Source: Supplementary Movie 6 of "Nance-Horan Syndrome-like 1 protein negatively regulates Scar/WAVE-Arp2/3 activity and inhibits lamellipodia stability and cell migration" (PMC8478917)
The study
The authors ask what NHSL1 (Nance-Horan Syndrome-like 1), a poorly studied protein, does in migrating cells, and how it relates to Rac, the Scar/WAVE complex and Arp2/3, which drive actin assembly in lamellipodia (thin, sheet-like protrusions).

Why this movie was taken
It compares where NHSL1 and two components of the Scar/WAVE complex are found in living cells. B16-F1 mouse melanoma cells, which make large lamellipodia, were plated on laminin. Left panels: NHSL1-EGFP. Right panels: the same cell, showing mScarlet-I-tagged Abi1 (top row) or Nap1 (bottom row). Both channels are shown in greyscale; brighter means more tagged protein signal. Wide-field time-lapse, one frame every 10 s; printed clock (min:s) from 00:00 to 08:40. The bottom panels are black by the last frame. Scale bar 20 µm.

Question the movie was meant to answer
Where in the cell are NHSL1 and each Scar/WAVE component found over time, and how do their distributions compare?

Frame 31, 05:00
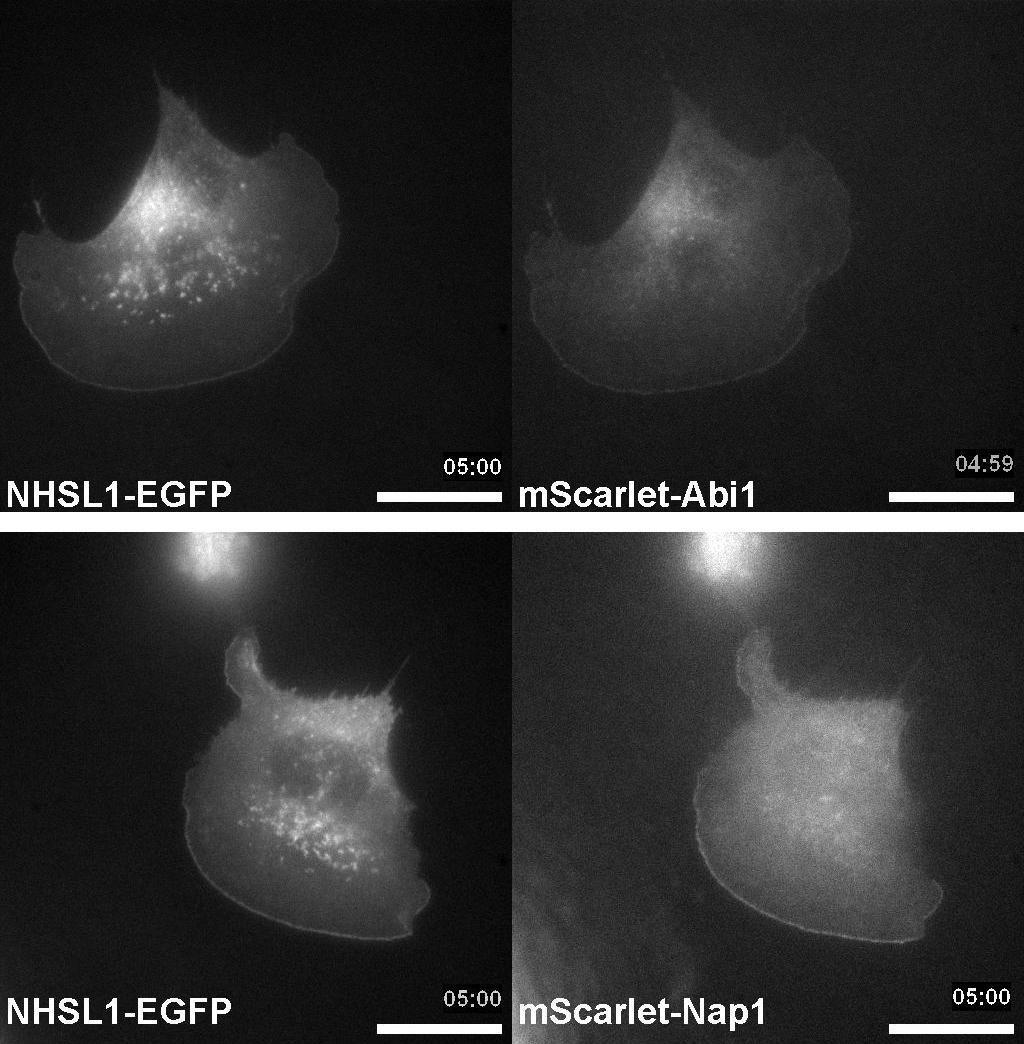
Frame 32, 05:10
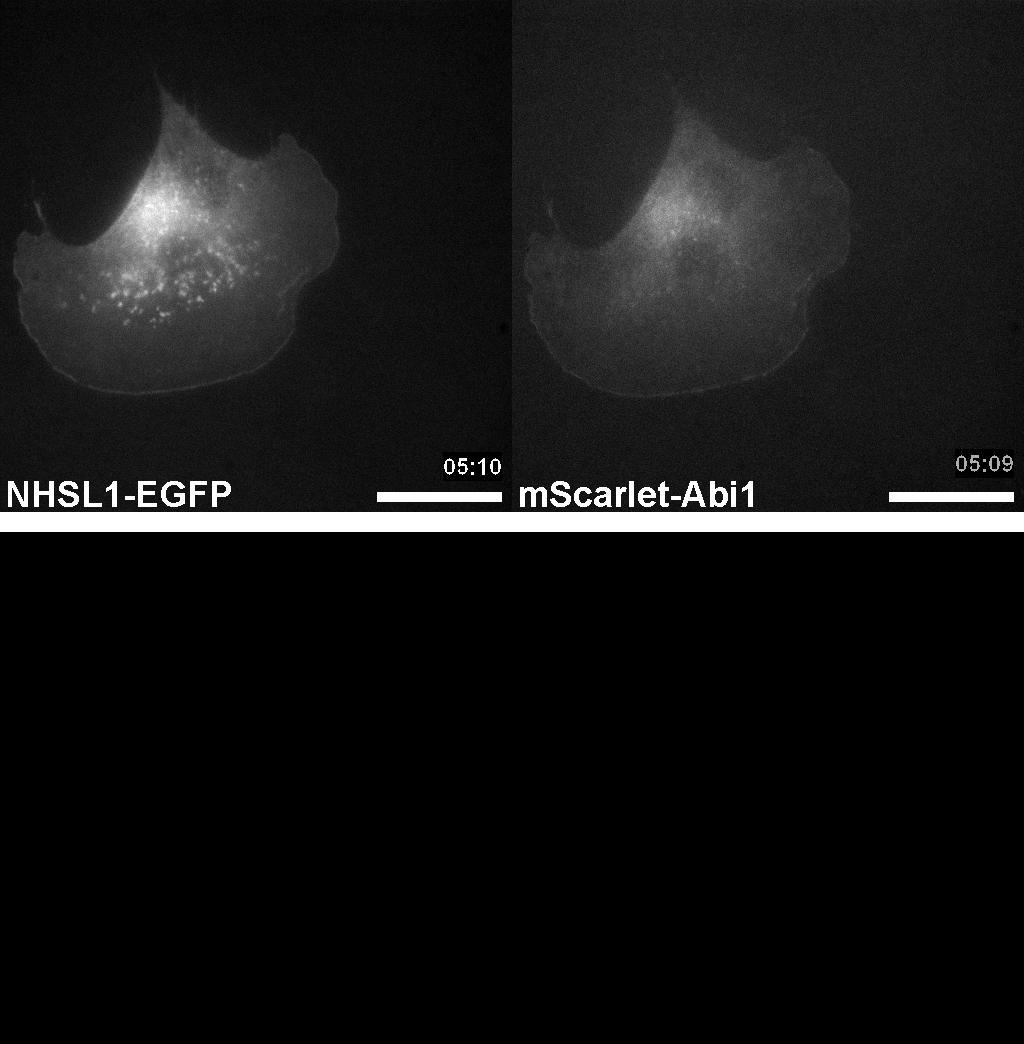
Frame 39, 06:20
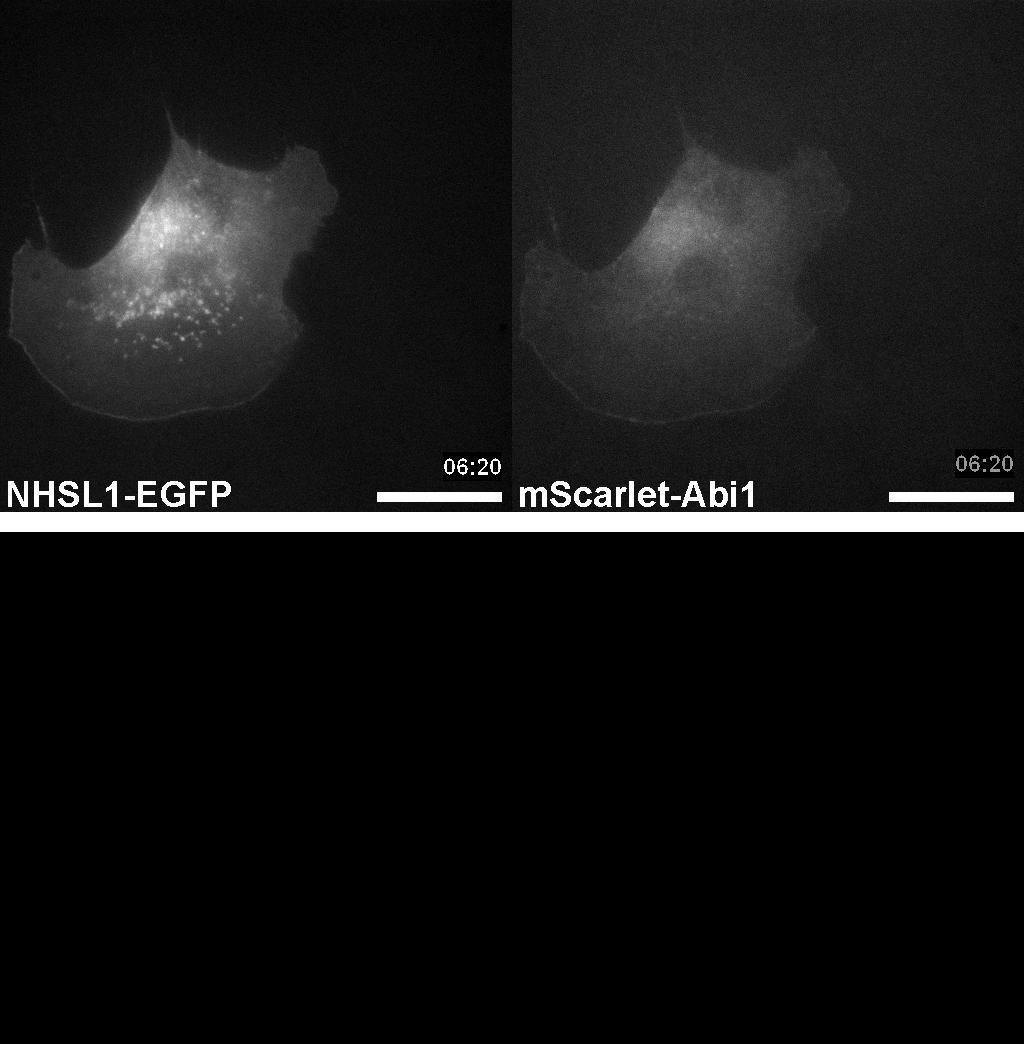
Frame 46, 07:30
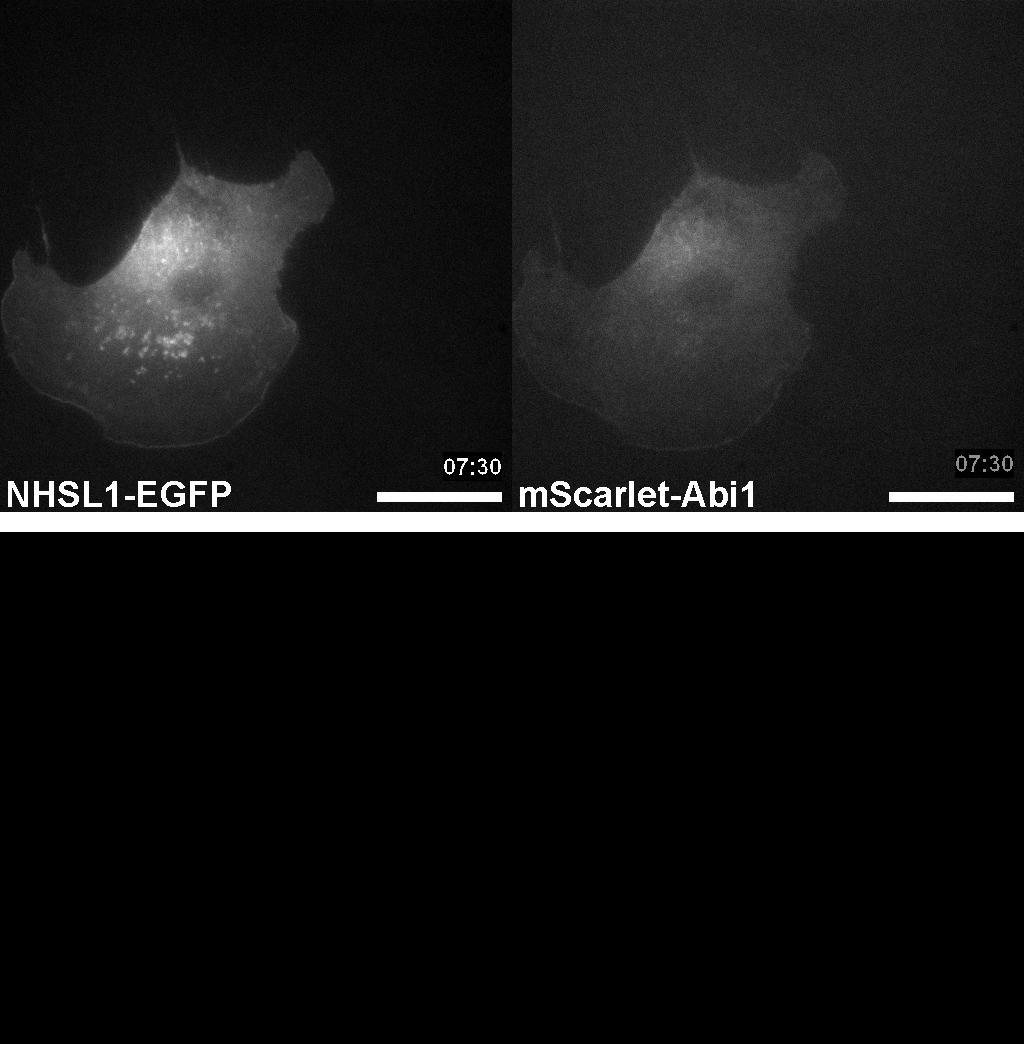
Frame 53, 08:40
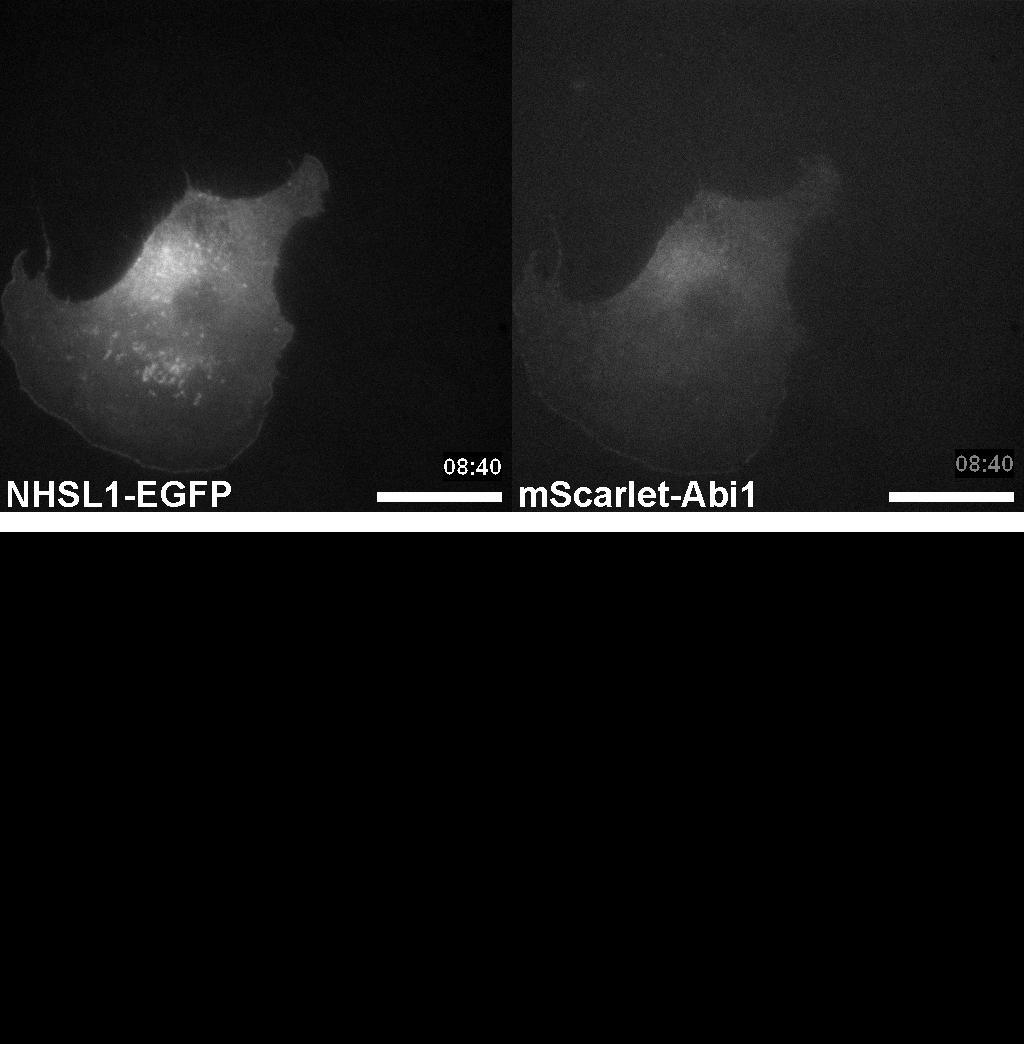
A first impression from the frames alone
A rim-free stall travels sideways along the front and heals behind itself. Seen: from about 06:40 one stretch of front stops, leaving a step. At the step the NHSL1 rim is missing, and Abi1 as far as it can still be traced. The step moves roughly 10 µm along the edge in about 100 s, while the stretch behind it regains a rim and advances. By 08:40 the front is nearly smooth. Known: lateral waves of Scar/WAVE and of protrusion are described in other motile cells. Inference: this may be a wave of lost recruitment, an inverse protrusion wave, in which NHSL1 leaves and returns with the complex. A step carried sideways by tension or adhesion could look the same. The NHSL1 behaviour inside such a travelling gap is not covered by the background.

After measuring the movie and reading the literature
A gap in the cell's front travels sideways
In one of six crawling melanoma cells looked at, a short stretch of the front loses both NHSL1 and its partner Abi1, pulls back slightly, and this gap slides about 11 µm sideways in 100 seconds while the edge behind it at least partly regains both proteins.

What could not be tested comes first. There is no membrane, actin or adhesion marker, no usable knockout comparison, and one event only: 1 of 6 NHSL1-expressing cells looked at.

A crawling cell pushes its front forward with a thin actin sheet, the lamellipodium. Its tip carries the Scar/WAVE complex, which drives actin assembly, and NHSL1, which the source paper calls an inhibitor of that complex. Does a break in this tip travel, and what does NHSL1 do inside it?

The break is real. In the upper cell the lower-left front loses its NHSL1 rim at about frame 40 and a step forms. Kymographs show the same diagonal track in edge speed, NHSL1 and Abi1. The gap centre moves 11.2 µm in 100 s while the background stays put, which rules out a step pinned to the laminin. On 3 of 3 rays in its path the site had a rim and was advancing, then lost the rim and retracted about 1 µm, then advanced again; a ray outside the path never dips. NHSL1 recovers fully on the first ray. Recovery on the later rays is partial, and Abi1 on the last one is back only in the final frame.

NHSL1 and Abi1 go and return together at 10 s resolution, correlating best at zero lag. A hint that NHSL1 returns late did not survive a contour-based repeat. That repeat itself gave one implausible dip in an intact stretch, in frame 43, so the claim rests on the multi-frame track and not on single dips.

The best reading is a lateral wave of tip collapse and recovery. Whether signalling, membrane tension or adhesion carries it is untested. Lifting of the edge out of focus may contribute: the other flank clearly folds inward at frames 42-45, and my volume-marker calibration failed.

No other cell shows the full pattern. In Movie 3 a step with loss of Lpd and NHSL1 spreads sideways but does not heal, which speaks against healing being general. Movie 1 shows short notches that smooth out, by eye.

The source paper uses the movie for co-localisation, measures interruptions in Fig. 10 and suggests a role for NHSL1 in lateral propagation; the passages read do not describe this gap. Lateral edge waves, Hem-1 waves and VASP-depletion waves are established, and NHSL1 is known to sit in a complex with ABI1. What remains new is a single example of NHSL1 followed through such a gap.

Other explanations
1. Geometric or mechanical step: the right-hand lobe keeps protruding, its flank retracts, and the left front grows in behind, with tension or adhesion carrying it. For: the right lobe advances steadily and its other flank also retracts. Against: sites on the path had a full rim and were advancing before the gap arrived. About 20%; not separable from a mechanical wave here.
2. Edge lifting or folding out of focus, so the rim is blurred rather than lost. For: wide-field imaging, faint streaks inside the gap at frames 48-50, folded rim on the right flank at frames 42-45. Against: no displaced rim of comparable brightness at the left gap in frames 42-47. Needs a membrane or volume marker; not available, and my attempt to calibrate with the Movie 2 cytosolic marker failed. About 13% as sole cause.
3. Drift, focus, bleaching or display artefact: under 2%.
4. Step fixed to the laminin while the front advances round it: refuted.

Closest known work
Nearest: PMC10332813 (opened in passages), eLife review. Same: protrusions and retractions travel laterally along the edge in fibroblasts, keratocytes and Dictyostelium; Hem-1 (Scar/WAVE) waves organise the neutrophil edge; in a keratocyte model, local VASP depletion plus lateral spread of protrusion gives edge waves. Left as new: following NHSL1 with Abi1 through one such gap in a B16-F1 cell.
PMC10272187 (opened in passages): NHSL1 in a WAVE Shell Complex with ABI1 that lacks WAVE; NHSL1 at the B16-F1 lamellipodial edge, 10 s movies, radial kymographs, FRAP. Co-behaviour of NHSL1 and Abi1 is therefore expected. Differs: no edge-following gap analysis in the passages read.
PMC8478917 (opened): source, see above.
PMC3914813 (abstract only): protrusions travelling along the perimeter; PMC3305346 (abstract only): curvature waves in Dictyostelium; PMC7380942 (abstract only): RhoGTPase waves.

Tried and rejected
- Order of NHSL1 and Abi1: ray-based boundaries put the NHSL1 rear boundary further back by 2 to 7 degrees in frames 43-49, but the sign was opposite in frames 40-42 and 50. Along the contour NHSL1 minus Abi1 was -0.26 ± 0.46 µm (rear) and -0.38 ± 0.21 µm (lead), frames 41-50. No reliable order; lags shorter than about 10 s remain untested.
- Unregistered channels gave an apparent mean offset of about 1 µm; a 2.45 px vertical channel shift contributes.
- Contour profile gave a false-looking dip in frame 43 near x=180 px and missed the gap in frame 38.
- First segmentation threshold too high, replaced.
- Movie 2 calibration failed: it returned 0.41 for NHSL1 although the rim is plain. Movie 1 and 3 kymographs unreliable; judged by eye.
- Movie 9 contours: first attempt failed; second usable for the control only.

